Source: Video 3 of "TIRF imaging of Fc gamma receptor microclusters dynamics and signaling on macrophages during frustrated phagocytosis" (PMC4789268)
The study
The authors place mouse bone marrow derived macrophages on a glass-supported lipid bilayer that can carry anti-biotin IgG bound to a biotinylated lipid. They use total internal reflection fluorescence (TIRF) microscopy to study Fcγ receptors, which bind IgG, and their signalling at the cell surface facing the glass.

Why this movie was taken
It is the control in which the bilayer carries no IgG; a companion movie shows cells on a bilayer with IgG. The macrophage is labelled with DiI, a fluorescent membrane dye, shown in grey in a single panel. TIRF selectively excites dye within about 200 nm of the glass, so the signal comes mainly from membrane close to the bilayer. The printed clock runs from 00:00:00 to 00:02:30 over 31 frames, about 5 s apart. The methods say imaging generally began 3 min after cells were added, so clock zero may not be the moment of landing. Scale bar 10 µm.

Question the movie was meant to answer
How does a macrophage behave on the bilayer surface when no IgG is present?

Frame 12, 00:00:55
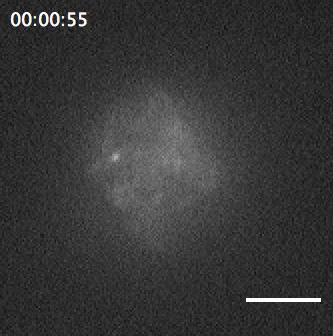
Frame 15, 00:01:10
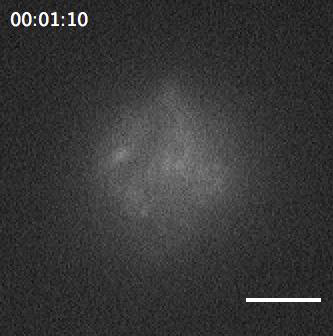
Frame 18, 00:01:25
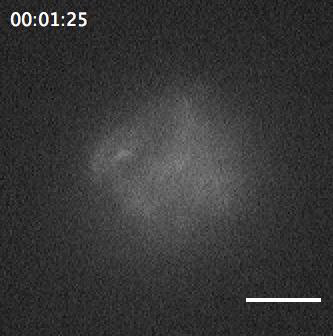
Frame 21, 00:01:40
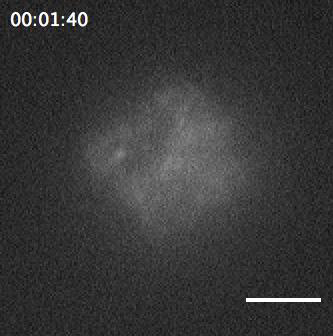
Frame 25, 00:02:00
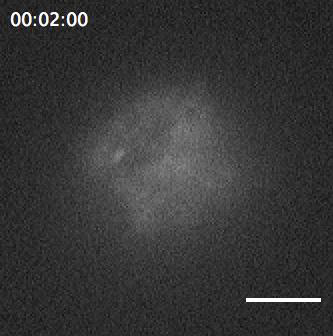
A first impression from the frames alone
A DiI-rich structure holds one place over the bilayer for about 95 s while the cell slides past it. The frames show a spot, streak, hook or rod that stays within about 1 µm of one position from 55 to 150 s, with a near-loss at 75 s, while the outline moves by about 2 µm and the lobe forms around it. Its shape and brightness change between 5 s frames. TIRF brightness depends on height, dye amount and orientation, so flickering without travel suggests a tethered object moving up and down. Candidates by inference: a fold or podosome-like protrusion held by a non-IgG receptor, an endosome docked near the membrane, or a bilayer defect exposing bare glass that the cell touches repeatedly. A point-like anchor that does not recruit neighbouring membrane would be a useful picture of what the cell does without ligand.

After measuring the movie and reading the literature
Bright membrane spot stays put under unattached macrophage
In one macrophage resting on a lipid surface without antibody, a small bright patch of membrane stays near one place for at least 70 seconds, perhaps 95, while the cell's outline shifts around it; a fold or finger of membrane pointing at the surface is the likeliest cause but was not tested.

This rests on one structure in one cell; the paper offers no second movie without IgG. Nothing here tests what the structure is, or whether it touches the bilayer.

What is seen is a bright membrane patch. It is well above noise and the strongest small feature inside the cell in 20 of 20 frames from 55 to 150 s, narrowly so in three. It lies within 1 µm of its starting position in 18 of those 20 frames.

Several results narrow the claim. Automatic linking gives an unbroken stay of 70 s, from 80 to 150 s, or 80 s if one frame may be skipped. It never gives the full 95 s, because at 75 s the patch is replaced by two faint ones. Staying put is not unique to it: dimmer features elsewhere in the cell can be linked for 65 to 80 s. A similar spot seen before 50 s moved about 1.7 µm in 10 s. The brightness changes are local, but much of their range comes from two early frames.

The outline does move around the patch. The left margin retreats nearly 3 µm and returns, and after 85 s the cell's centre shifts about 1.6 µm while the patch scatters by 0.3 µm. Six ways of defining the centre agree. Whether the membrane body slides, or only its outline deforms, is unresolved because texture matching was too weak.

The likeliest reading is a fold or finger of the cell's underside that keeps pointing at the glass. Its elongated, splitting shape suits that, and the other long-lived features suggest such persistence may be ordinary in a resting cell. A fixed site on the bilayer is a serious rival: the patch is steadier in the image than in the cell, and the bilayer movie has stationary specks at roughly one per cell footprint, although in another sample and dye. The site is never uncovered and drift cannot be measured. A docked vesicle is also possible. Interference reflection, an actin marker and a bilayer colour would be needed.

The paper says that cells without IgG simply roll. I viewed all four figures; only Figure 2c shows this experiment, with the spot faint and unremarked. The nearest work I opened shows T-cell contact spots that barely move sideways, flicker vertically and can last a minute or more. What is left as new is a larger, elongated example in one macrophage. I rate it a new case of a known kind, of low to modest interest.

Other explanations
1. Site-bound anchor (bilayer defect, adsorbed vesicle or debris): about 25%. For: image-frame steadiness with all six cell centres, while the outline moves 1.5-1.7 µm in y; weak brightness at the site in frames 1-5; fixed specks in the Bodipy bilayer movie (16 at 8 SD in about 4080 µm², 16 of 16 also seen earlier), roughly one per cell footprint (inference). Against: different sample and dye; wanders up to 1.3 µm, changes shape, splits at frame 16; not distinct from texture in frames 9-11. Untestable here: the site is never uncovered and there is no cell-free landmark for drift.
2. DiI-laden endosome or docked vesicle: about 15%. For: compact spot in frames 9, 12 and 13. Against: streak, hook and split shapes in frames 14-19. No endosome marker.
3. Podosome or integrin adhesion: about 3%. No actin or integrin channel.
4. Noise, compression or global intensity artefact: about 2%. Far above noise; uncorrelated with global brightness.

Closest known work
PMC4361759 (opened at passages): T lymphocytes, TIRF with membrane dye. Contact spots of about 0.4 µm, one shown on a neutral non-adhesive surface, last from under a second to a minute or more, barely move sideways (coordinate SD 46-348 nm, rare jumps of a few tenths of a micrometre) and flicker by vertical motion of about 67 nm plus slower 5-10 s motion; read as microvillus tips. Same: a nearly stationary, flickering membrane spot. Left as new: a macrophage, an IgG-free bilayer, a larger elongated feature of 70 s or more, in one cell.
PMC10036606 (opened at passages): T-cell microvilli make <0.5 µm close contacts on ligand-bearing bilayers; without CD58 contacts are less stable and cells drift. Different cell and surface.
PMC4789268: source paper, opened. PMC13720194 and PMC8006438 were seen only as search results, not opened.

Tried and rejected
Noise and global flicker rejected. Rigid carriage with the cell rejected: scatter is larger in the cell frame with all six centres, x slope 0.26-0.29, step correlation 0.005. One unbroken 95 s track: not obtained at any threshold. Uniqueness of the dwell: not upheld, dimmer features link for 65-80 s. Body-texture tracking to prove sliding: inconclusive, low correlations and runaway matches. Stage drift from a background corner: r about 0.14, unusable. First IgG control was dominated by the scale bar, redone. Part of a check failed and was replaced in a check. My earlier view that the cell hardly travels after frame 17 was wrong: its outline centre moves about 1.5-1.7 µm in y.

